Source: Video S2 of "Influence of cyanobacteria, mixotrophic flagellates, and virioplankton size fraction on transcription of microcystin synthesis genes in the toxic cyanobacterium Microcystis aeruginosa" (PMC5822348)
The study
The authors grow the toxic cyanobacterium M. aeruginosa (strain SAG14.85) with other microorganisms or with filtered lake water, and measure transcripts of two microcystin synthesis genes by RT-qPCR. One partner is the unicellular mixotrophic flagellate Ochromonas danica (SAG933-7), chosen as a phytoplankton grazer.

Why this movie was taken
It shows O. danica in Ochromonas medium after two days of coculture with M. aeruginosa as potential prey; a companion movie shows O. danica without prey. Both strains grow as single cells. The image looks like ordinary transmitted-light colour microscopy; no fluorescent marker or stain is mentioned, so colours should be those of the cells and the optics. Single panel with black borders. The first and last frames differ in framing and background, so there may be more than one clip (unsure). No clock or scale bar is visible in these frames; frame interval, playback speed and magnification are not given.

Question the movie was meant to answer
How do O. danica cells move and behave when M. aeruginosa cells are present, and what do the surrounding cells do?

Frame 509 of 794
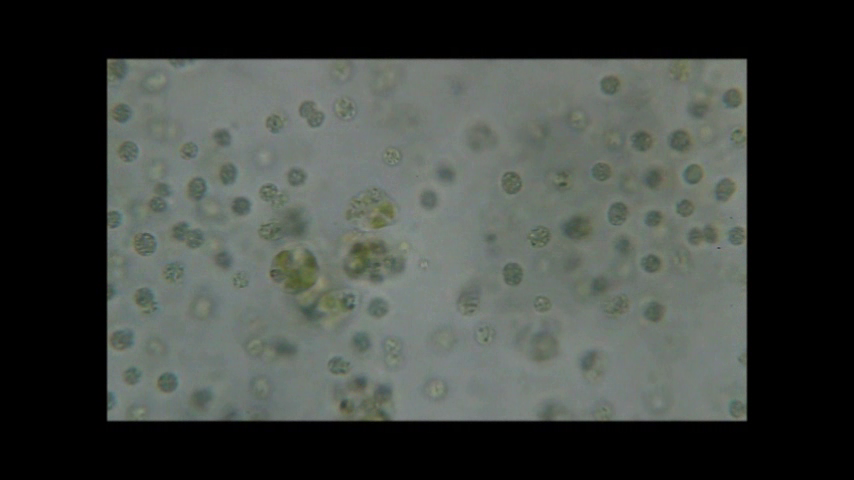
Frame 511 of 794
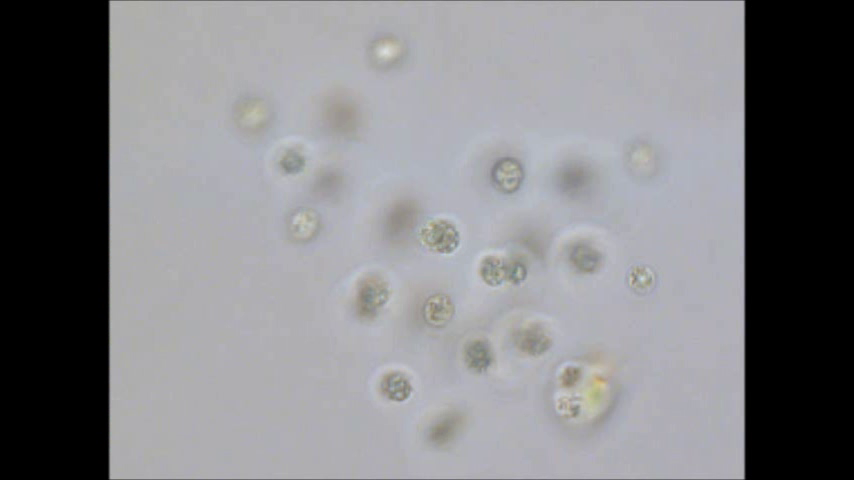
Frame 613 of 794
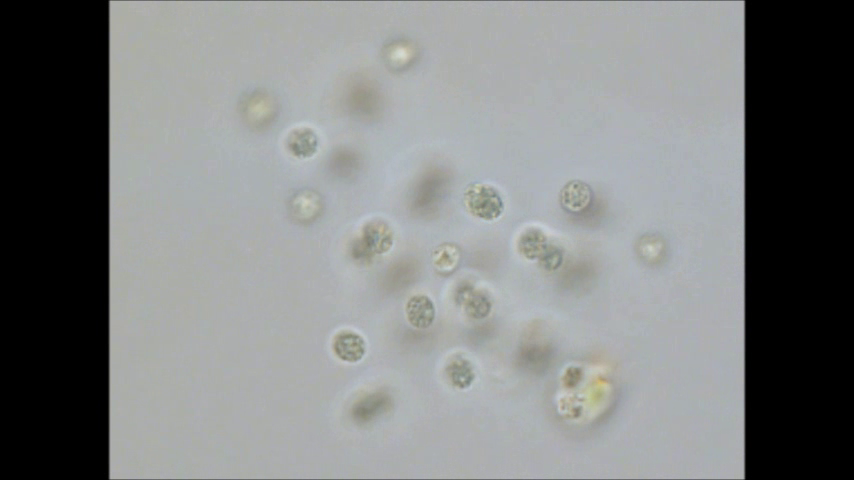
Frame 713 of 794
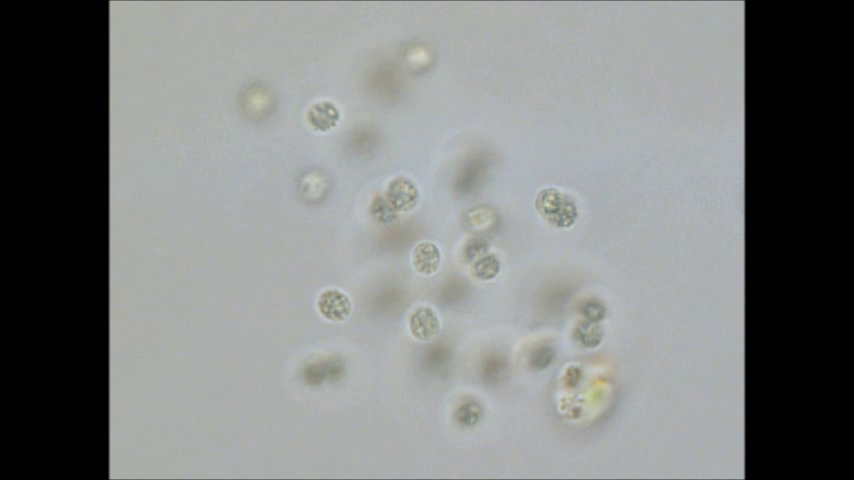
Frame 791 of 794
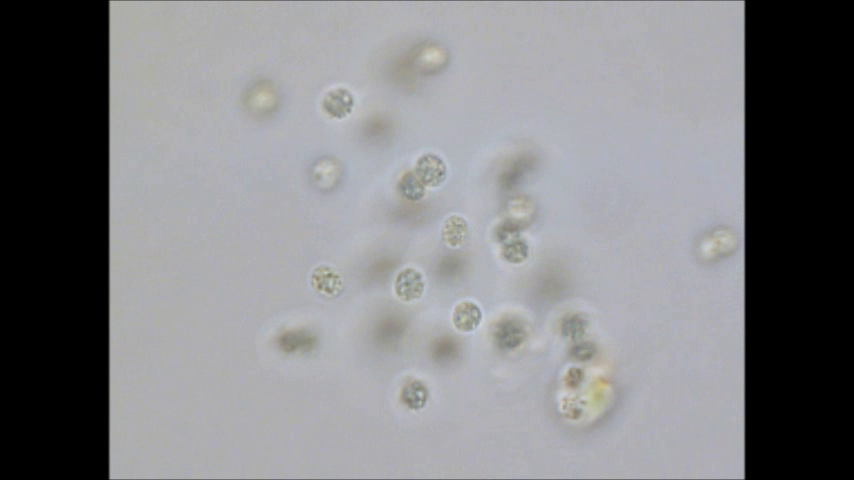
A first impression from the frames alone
The attached grazer appears to keep mostly the same prey in a nearly closed eddy, with almost empty water outside. Frames: the cluster turns as one slow circulation. Cells descend to the flagellate, leave on its opposite side, climb and cross back, while the surrounding water holds almost no Microcystis and only one pair visibly enters from outside. Knowledge: a suspension feeder pumping close to a surface can form recirculating eddies. Inference: the eddy may gather and hold prey near the grazer, or re-present cells already missed or rejected and so waste pumping. It could also keep prey exposed to grazer exudates, which would matter for a transcription study. A loose mucilage clump being stirred is an alternative.

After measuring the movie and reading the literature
Grazer's current whirls prey; returns not seen
In one short clip, an attached single-celled grazer stirs nearby cyanobacteria in a slow whirl, and about seven pass its mouth without being eaten, but none (0) is seen to come past twice.

The claim that the grazer keeps meeting the same prey is not shown: 0 of about 7 passes is by an object seen to pass before. The fastest estimated orbit (about 295 frames) is longer than the clip (about 283), and no track turns more than about 279 degrees. Beads, a grazer away from glass and a longer film would be needed and do not exist here.

What is seen is a real eddy around one attached Ochromonas. Frames 511-793 are one shot with a fixed grazer. Microcystis turn clockwise around a centre beside it, fastest close to the grazer and nearly still far away. The cells shear past one another: distances among 13 persistent tracks change by a median of 29%, so this is not a rigid clump. Mean radial motion is small, 0.00-0.21 of the turning motion depending on the centre, and of either sign.

Close views show single cells and pairs coming down on the right, sliding over or just in front of the grazer and leaving on the left. None of about seven is seen to be eaten, and an eighth arrives as the clip ends.

Closure is inferred by relay. Of six tracks leaving the grazer, four end on a path that another cell carries onward; two do not. One relay, 24 to 0 to 5, comes almost back to the grazer. Several matches differ in sharpness and may be at other depths. Only 13 of 37 tracks span the clip, and one cell and one pair join from the right, so the eddy is not sealed.

The surround is sparse, not empty: an upper-left tail has about half the inner density and the right side is nearly bare. Detections inside fell slightly during the clip. Gathering of prey is therefore untested, and a loose clump being stirred fits as well.

Clip 2 has two opposite turning flows and clip 1 a weaker one. Video S1 has no prey and cannot test this.

The authors report the current and that prey 'spin' in it, without pass counts in the passages I read; the picture of Fig S1 could not be opened. The nearest opened review, PMC12423646, states that attached feeders can form closed eddies and process the same water repeatedly; Vorticella between glass does so measurably. The glass may cause much of this eddy, so it says little about a flask or lake, and nothing about toxin genes. It is a modest new example of a known effect.

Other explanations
(1) Stirred mucilage clump as the whole account: about 8%; against, the shear and distance changes. A loose starting clump that is merely stirred, explaining the bare surround without gathering: about 50%, compatible with the eddy. (2) Open current with cells replaced: about 15%. For: one cell and one pair join, 2 of 6 exits lack a return path, only 13 of 37 tracks persist. Against: small mean radial motion, no long track ends at the margin. (3) Drift or stage motion: about 3%; grazer fixed and far cells nearly still. (4) Eddy gathers prey: cannot tell; denser inside but detections there fell from 27.8 to 23.9, against gathering, though focus affects counts. (5) Rejection versus missed contact: not separable at this resolution.

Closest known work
Nearest: PMC12423646 (opened by passages). Attached flagellates forcing flow toward their surface should form a closed toroidal eddy and process the same water repeatedly, though slow recirculation makes it fragile. Same mechanism. PMC6189993 (opened by passages): Vorticella between close surfaces shows dual vortices set by the gap; V. picta flow about 1/3 fresh, 2/3 recirculated. Same phenomenon in a ciliate. PMC12854670 (opened by passages): sessile ciliates tilt to avoid recirculation. PMC5822348 (source, opened by passages): prey 'spin'. PMC5215566 (title and opening only): flows of mixotrophic haptophytes. Pepper et al. 2010, 2013 not found by search; known through the reviews. Left as new: only a tracked example for one O. danica with Microcystis, with 0 of about 7 passes ingested.

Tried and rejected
Second pass by one object: 0 found. Rigid clump: rejected by shear. Inward trapping: tracers drift 6-56 px inward per orbit, but flow is biased in the fast leg and real radial velocity changes sign with radius and centre, so not claimed. Centre choice: conclusions on turning hold, maximum sweep ranges 166-279 deg. First flow attempt on clips 1 and 2 gave no output, second had border artefacts; tracks used instead. Tracks break in the fast leg and were joined by eye. Real speeds not given.

